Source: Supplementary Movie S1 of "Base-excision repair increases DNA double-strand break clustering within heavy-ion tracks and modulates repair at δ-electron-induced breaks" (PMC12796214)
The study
The authors irradiate cultured human cells with fast iron ions, a component of space radiation, or with X-rays, and use microscopy of repair proteins to study DNA damage along the ion paths and elsewhere in the nucleus. One part tests the role of base-excision repair (BER) using inhibitors.

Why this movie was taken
It is the live-cell part of the BER test. Living human osteosarcoma cells (U2OS) express GFP-tagged NBS1 (NBS1-2GFP, shown in grey), an early marker of DNA double-strand breaks. Left panel: control (DMSO). Right panel, "+ BERi": cells pre-treated for at least 1 h with TH5487 (OGG1 inhibitor) and methoxyamine (indirect APE1 inhibitor). Both were irradiated with Fe ions (350 MeV/n, 3 × 10⁶ particles/cm²) nearly horizontally, at about 2° to the cell layer. One Z-stack per minute, from 1 min before to 44 min after irradiation; clock in minutes is printed. White scale bars have no printed length (10 µm in the related figure).

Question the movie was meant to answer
How does the NBS1-GFP signal in the nucleus behave over time after irradiation, and does it differ between control and BER-inhibited cells?

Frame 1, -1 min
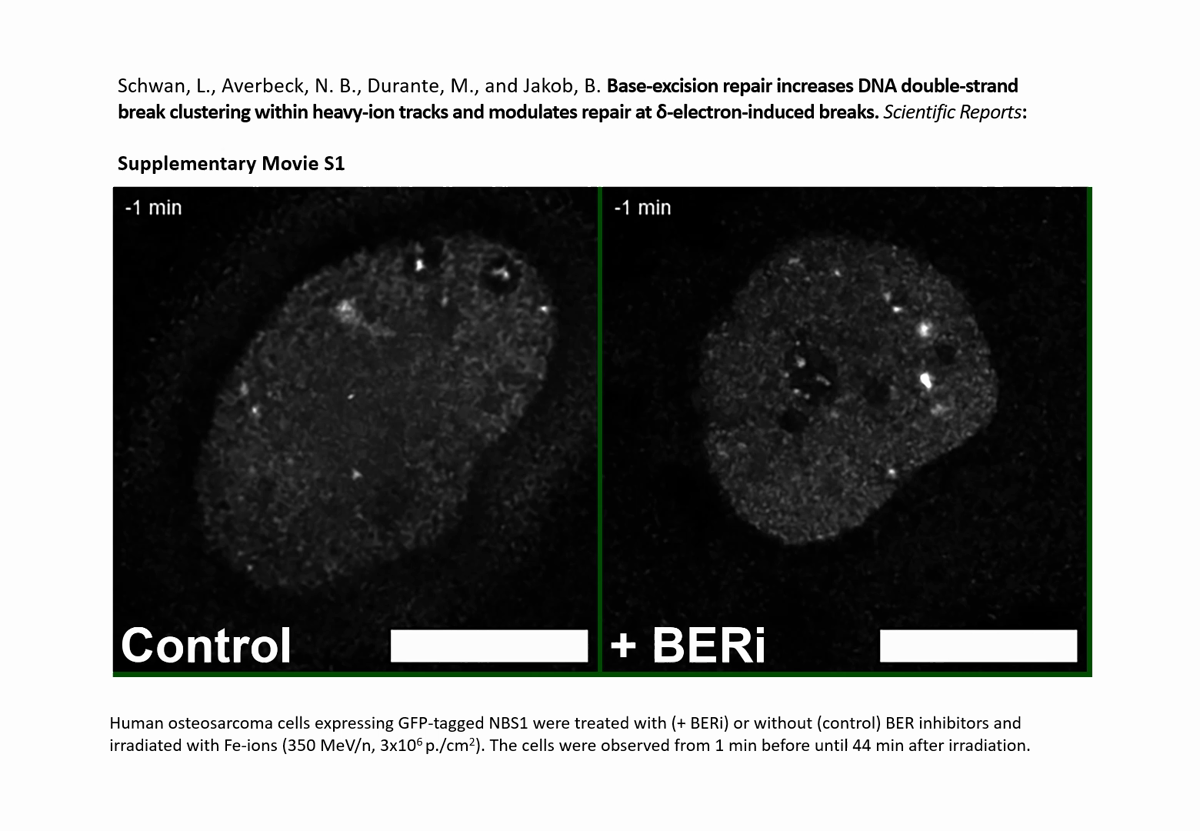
NBS1 belongs to the MRE11-RAD50-NBS1 complex, which binds broken DNA ends within seconds to minutes and, through NBS1, recruits and activates the kinase ATM. ATM phosphorylates H2AX, MDC1 docks on that mark, and MDC1 holds more NBS1 on the flanking chromatin, so a break becomes a visible focus. A nearly horizontal iron ion should leave a line of dense damage across the nucleus, while its ejected δ-electrons scatter sparser lesions farther out. Base-excision repair matters because OGG1 removes oxidised guanines and APE1 cuts the resulting abasic sites; incisions close together on opposite strands could turn base damage into extra double-strand breaks. TH5487 blocks OGG1, and methoxyamine caps abasic sites against APE1, so the inhibited cell tests that contribution.

One minute before irradiation, both nuclei hold most of their NBS1 as a diffuse nucleoplasmic pool, with no linear array. Each already carries a few bright foci, probably replication-associated breaks or, in these ALT-positive U2OS cells, telomeric PML bodies, where NBS1 is known to gather. NBS1 is sparse in dark compartments that are probably nucleoli, though some contain small bright spots. The inhibited nucleus has somewhat brighter foci, but one cell per condition cannot show a drug effect. These pre-existing foci are the baseline for judging new ones.

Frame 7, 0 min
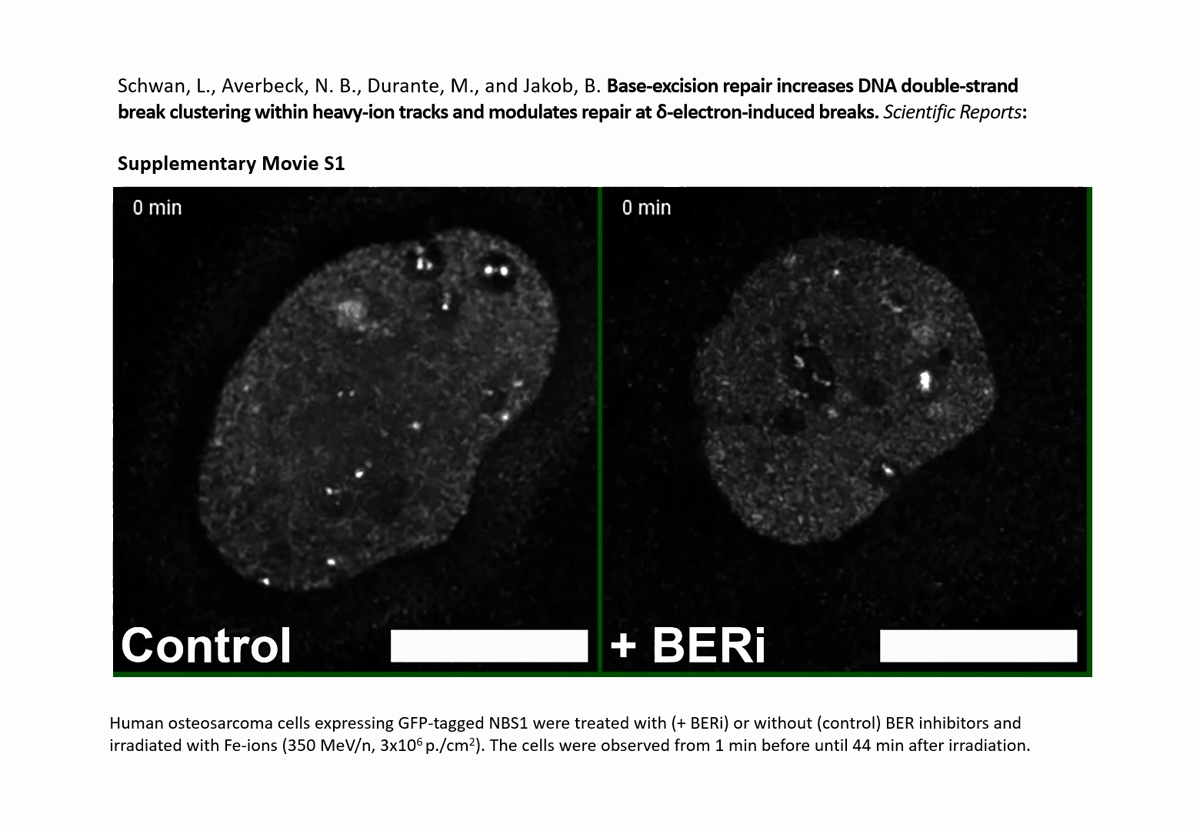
Neither nucleus has yet gathered NBS1 into a clear ion track. The ions cross in far less than a second, but MRE11-RAD50-NBS1 must first find the ends, and the ATM-γH2AX-MDC1 loop must load the flanking chromatin. In other live-cell ion experiments, NBS1 streaks take tens of seconds to minutes to emerge, so this frame probably falls at or just before that rise.

The control nucleus does show more compact NBS1 spots, scattered through its interior and along its edge, and brighter pairs inside the dark, probably nucleolar compartments. These could be very early recruitment, but the nuclear rim and texture have also sharpened, so a change of focal plane may simply reveal foci that already existed. The inhibited nucleus argues for that caution: one of its two brightest foci fades to a diffuse patch while the other persists, with the nucleoplasmic pool little changed. No inhibitor effect can be read yet.

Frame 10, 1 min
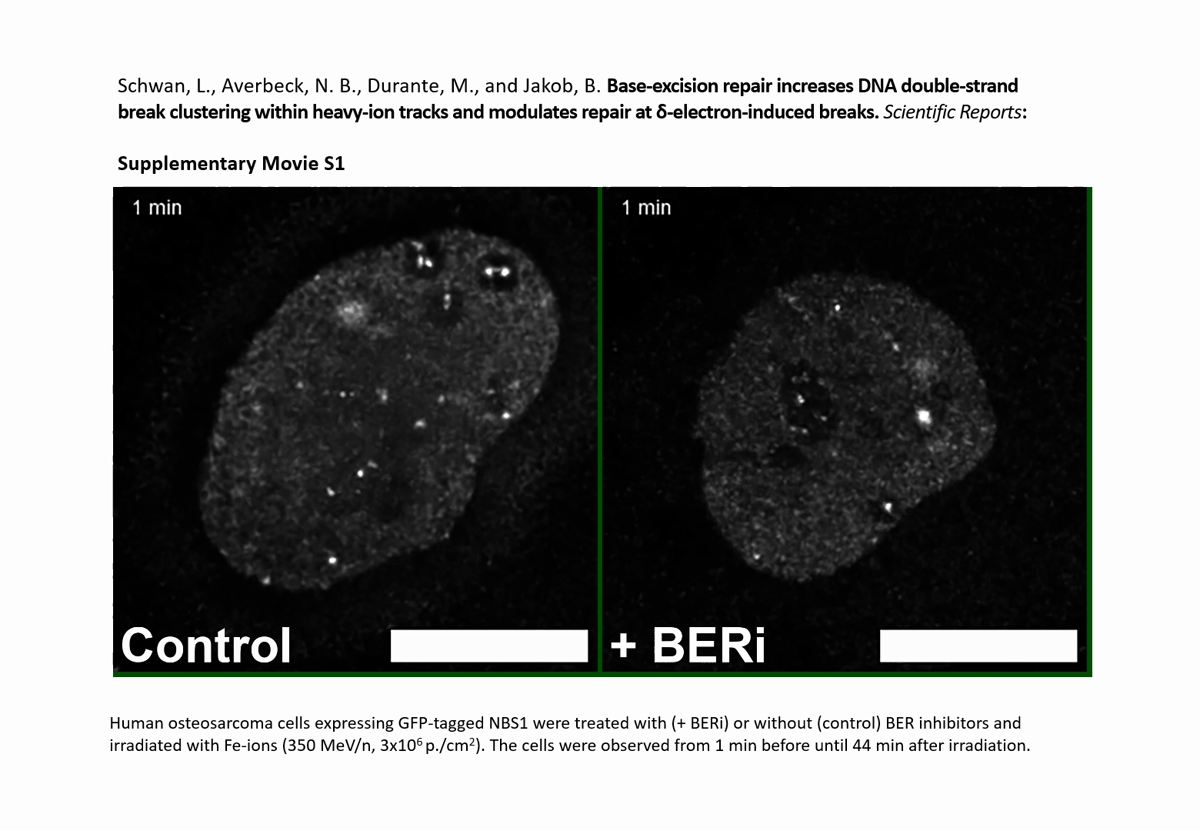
The control nucleus is probably starting to load NBS1 along an ion path. A broken row of small, faint foci now crosses its middle, where only a close pair lay a minute ago. Sites that appear together along one line fit a single traversal better than randomly scattered spontaneous breaks, and in other U2OS cells hit by fast iron ions NBS1 becomes clearly visible on the track at about 50 s (PMC6989695). The gaps suggest that only some damaged sites have collected enough NBS1 to stand out, probably through direct MRE11-RAD50-NBS1 binding and the first γH2AX-MDC1 loading. The diffuse pool is little depleted, so most NBS1 remains unbound. The close pair lies on this row, but a spot was already there before irradiation and the pair has not brightened, so it is probably older and only happens to lie on the path.

The BER-inhibited nucleus shows no such row. Its outline and bright foci shift together, by about 2 µm, so the sample moved rather than the chromatin. One small compact focus has appeared near its edge, where there was at most a faint smear before. It may be a first recruitment site, but one focus cannot show a path. An inhibitor effect cannot be inferred, since this nucleus may have been hit differently.

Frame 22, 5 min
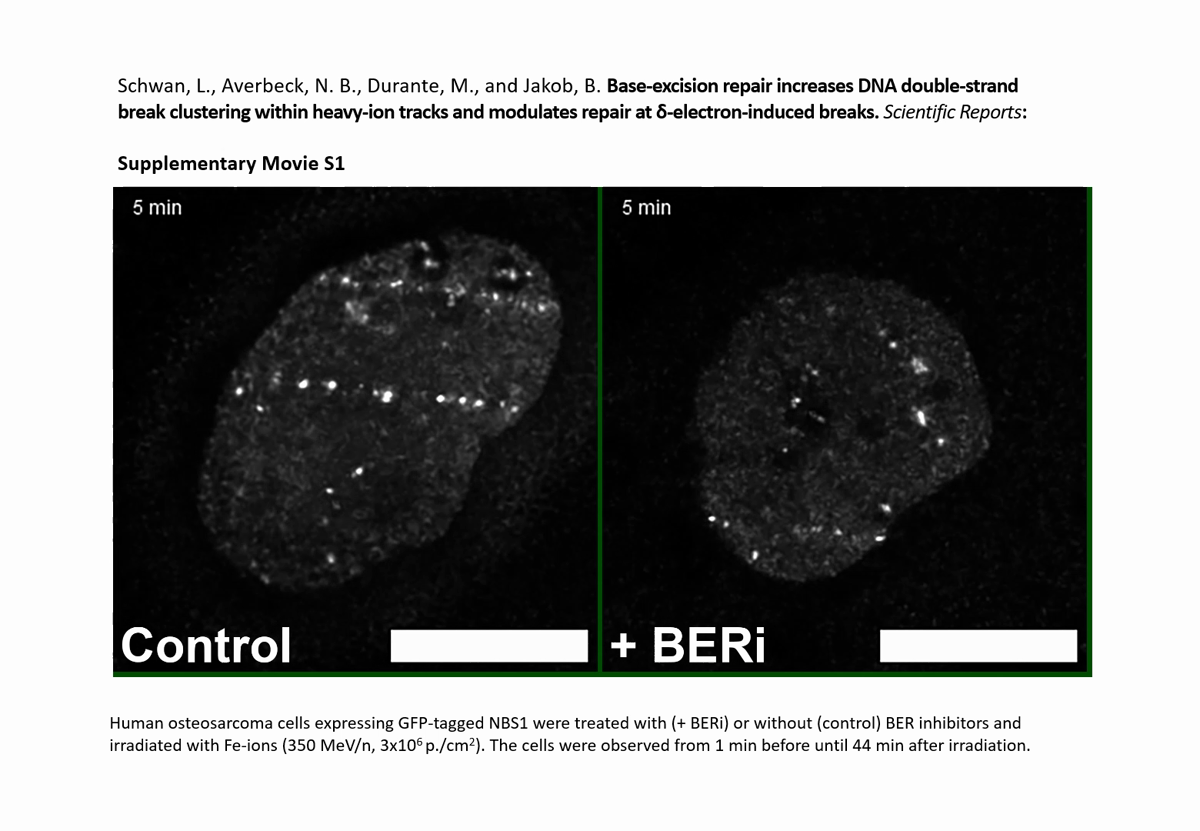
The control nucleus is now loading NBS1 onto two ion paths, which confirms the traversal read at 1 min. The middle row gains fastest between 1 and 3 min and is still brightening at 5 min. Its foci keep their places, as expected if MDC1 adds NBS1 to damaged chromatin that moves little. A second, nearly parallel row emerges near the nucleoli, starting as a few spots at 2 min and crossing the nucleus by 4 to 5 min. The close pair of older spots on the middle row fades instead of growing, and two compact spots farther off change little, so the gain is specific to the tracks.

The BER-inhibited nucleus also recruits NBS1. The single focus near its edge more than doubles in brightness between 1 and 4 min. It lies off the later path, so it could be a δ-electron break or spontaneous damage. A row of small foci then emerges at 4 min, after one isolated spot at 3 min, roughly parallel to the control tracks. Recruitment therefore does not require full OGG1 and APE1 activity, assuming the inhibitors work. The later row need not be a drug effect: in another study of the same cell type and ion energy, BER inhibitors did not change the timing of NBS1 loading on tracks (PMC6989695).

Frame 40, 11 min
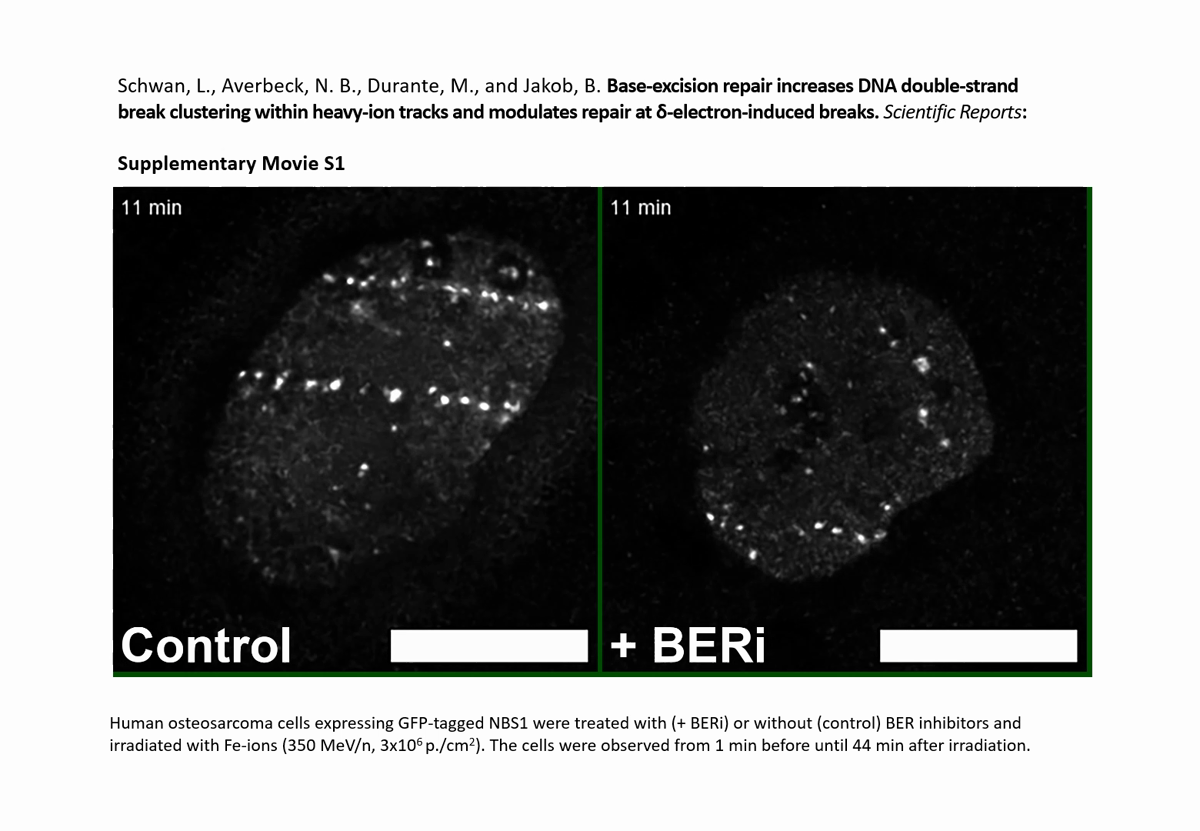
Both nuclei are now in the amplification phase, building up NBS1 at sites already marked rather than opening new paths. In the control, the track near the nucleoli fills into a nearly continuous row by about 7 min, and the middle row gains foci toward one nuclear edge. Individual foci then become brighter and broader while keeping their order and spacing, as expected if γH2AX-MDC1 spreads along chromatin that stays in place. The diffuse pool dims further. The whole nucleus, foci included, also loses signal, by about 15% in the control and 25% under the inhibitors since 0 min. Binding alone only moves NBS1 and would not lower that total, so bleaching probably contributes.

The BER-inhibited nucleus consolidates its single track by 7 to 8 min, and the foci brighten through 11 min, so amplification also proceeds under the inhibitors. Its track has fewer foci, but it crosses about 9 µm of nucleus against about 14 µm for the control's middle row. Its older sites behave differently from one another: one of the two brightest, which had turned diffuse at irradiation, is compact again, while the other slowly dims.

In the control, two small foci lie off the tracks, one between them and one just below the middle row. They recur intermittently from 6 min and could be δ-electron breaks, although focus changes or spontaneous damage remain possible.

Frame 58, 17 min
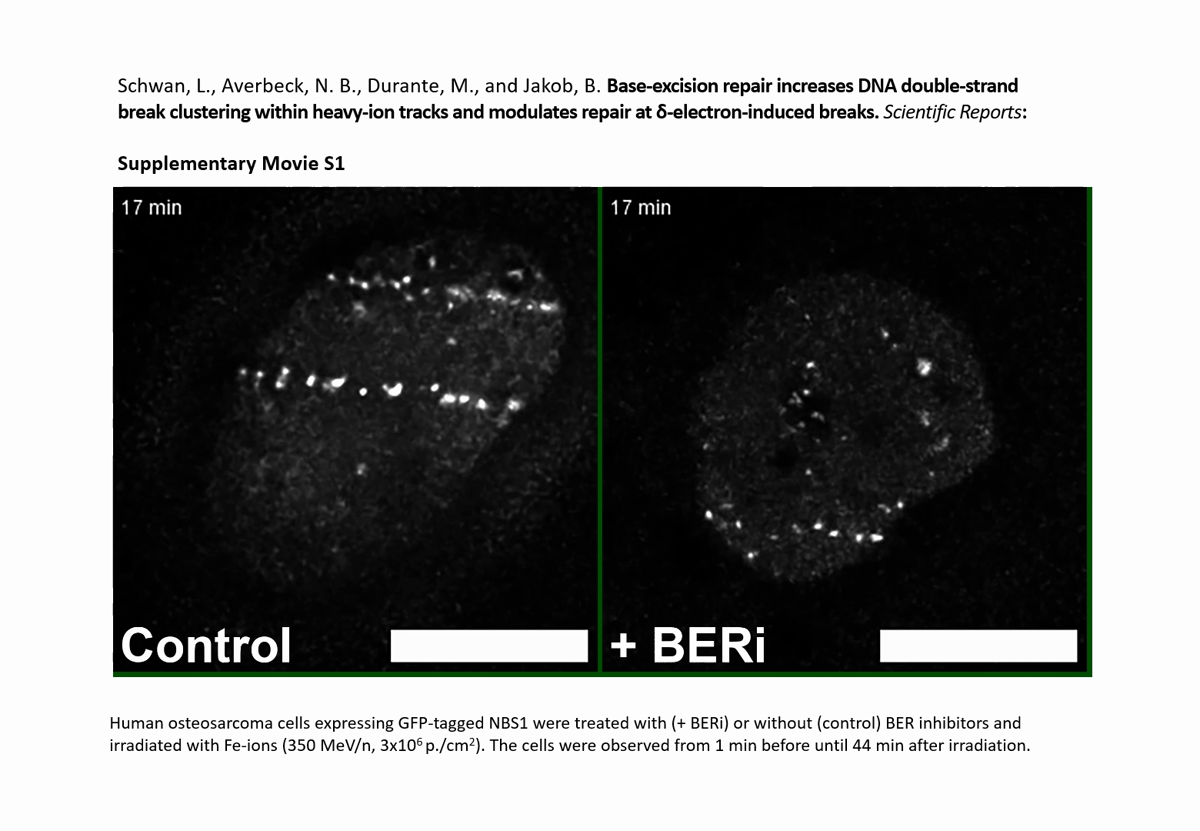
Both nuclei are moving from rapid loading toward a plateau, holding NBS1 on the tracks they already have and opening no new path. In the control, the middle-row foci keep their order while several broaden and some neighbours nearly merge, probably through γH2AX-MDC1 spreading or short-range chromatin movement that the optics cannot separate. A site in the central gap brightens from 11 min and levels off by about 15 min. It could be a break that formed or loaded NBS1 late, or, since it lies near where the faint older pair had been, an older site gaining NBS1. The track near the nucleoli dims slightly and looks more ragged.

The control's spots in the far end of the nucleus, including older ones, vanish together with the sharp outline there by 13 to 15 min. Loss of focus explains this better than repair. The focus just below the middle row is last seen at 15 to 16 min, and the one between the tracks only fluctuates.

The BER-inhibited nucleus retains its track, and a few fainter foci fill gaps. One new compact focus appears off the track end, beside an older spot at the nuclear edge, faintly at 11 min and clearly from 14 min. In X-irradiated cells, BER inhibitors lengthened the delay before isolated breaks showed NBS1 (PMC6989695), but one late focus cannot establish that here. Its spots around the nucleolus also brighten by 15 min, while one of its two brightest older foci falls below half.

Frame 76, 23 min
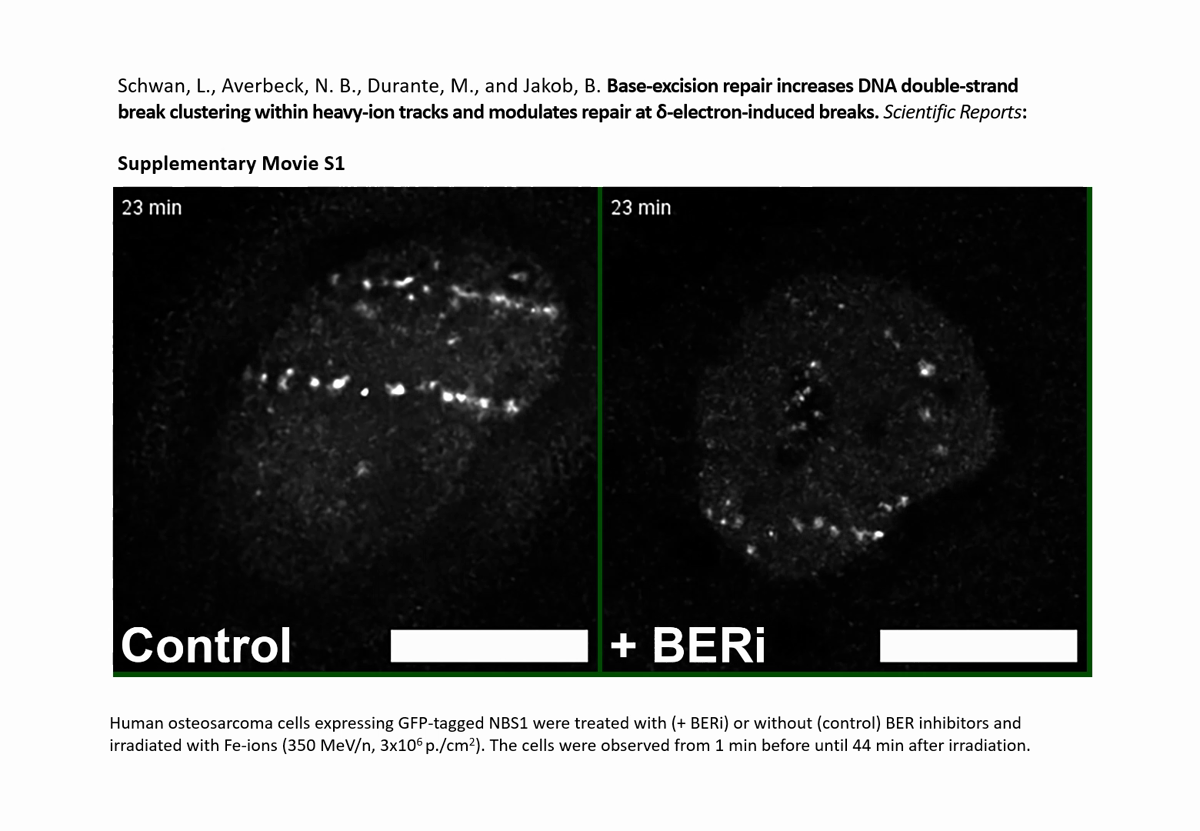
Both nuclei are now on a plateau, with NBS1 held on established tracks. This is expected if many breaks remain open, because densely damaged ends are slow to rejoin and γH2AX-MDC1 keeps exchanging NBS1 onto the flanking chromatin. In other cells NBS1 on ion tracks also saturates and stays stable for about 45 min (PMC6989695). In the control, the middle-row foci keep their order, and the late-brightening central site stays compact and bright. Toward one nuclear edge, foci on both tracks blur into short chains, perhaps through spreading or short-range chromatin motion, while the opposite end of the middle row dims slightly as that part of the nucleus loses focus.

The BER-inhibited nucleus retains its track, but the change along it is uneven. From about 20 min the foci in the middle and at one end become fainter and less compact while small neighbours fill in, yet the focus at the other end stays at its brightest. General release of NBS1 would not spare one end, so a slight tilt or focus drift, or local redistribution, fits better than a drug effect. The late focus beside the nuclear edge persists and brightens.

The control's focus between the tracks and its older compact spot persist with fluctuating brightness, so short dips in either cannot be scored as repair.

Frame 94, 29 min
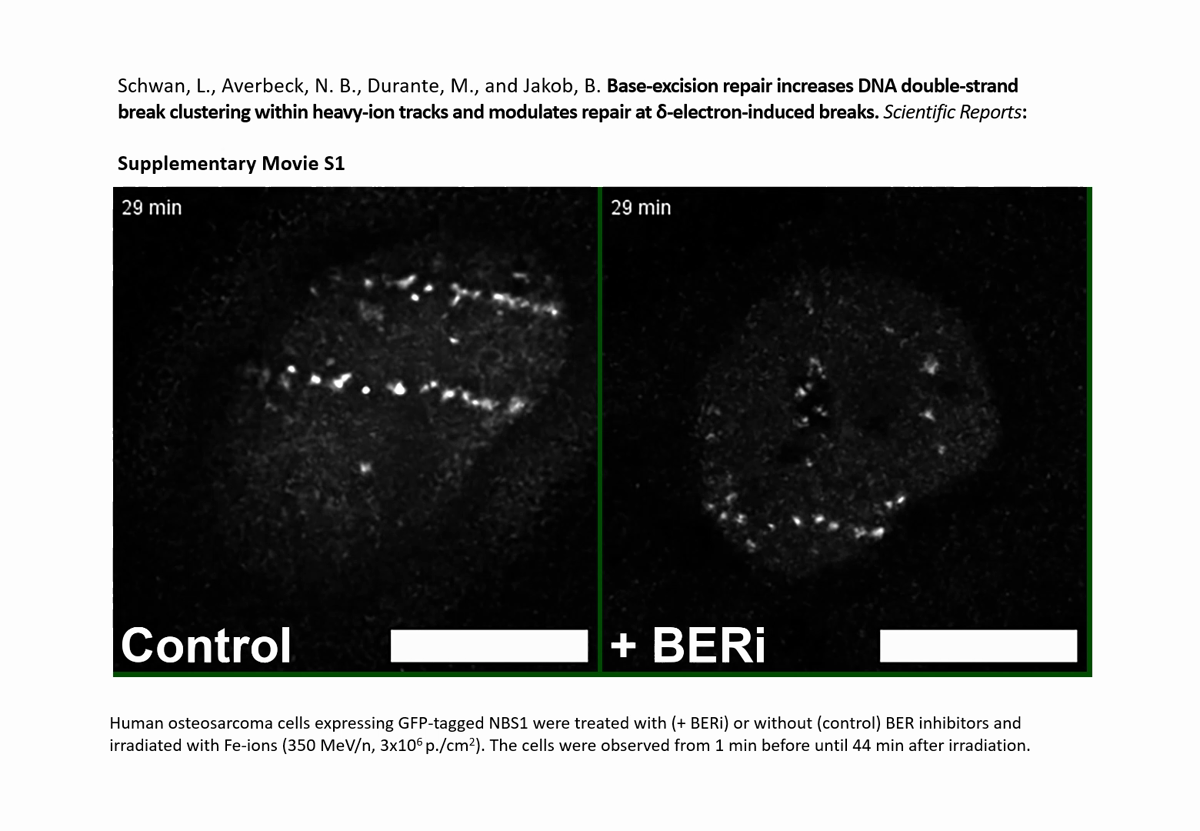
Both nuclei stay on the plateau, holding NBS1 on the same tracks with no new path, so much of the damaged chromatin probably still carries the γH2AX-MDC1 platform at 29 min. In the control, the central middle-row foci stay compact and keep their order. Toward one nuclear edge, the chain on that row loosens into smaller, more evenly spread foci from about 26 min, suggesting local chromatin motion or NBS1 redistribution within damaged domains rather than migration along the track. The opposite end remains faint.

The BER-inhibited nucleus also keeps its track, and foci that had dimmed after 20 min are distinct again, so NBS1 was not lost from the row. The row holds its brightness while the whole nucleus keeps fading, so its share of the remaining signal rises slightly. The older sites diverge: the spots around the probable nucleolus stay steady, while the brighter remaining old focus loses about half its signal between 24 and 25 min. A step that sharp could be a focus change or the break-up of that assembly; either way the track does not follow it.

The control's compact pre-existing spot peaks near 26 min and then dims, while the focus between the tracks nearly vanishes and returns by 28 to 29 min. Brief disappearance therefore cannot be scored as repair. No inhibitor effect on retention is evident.

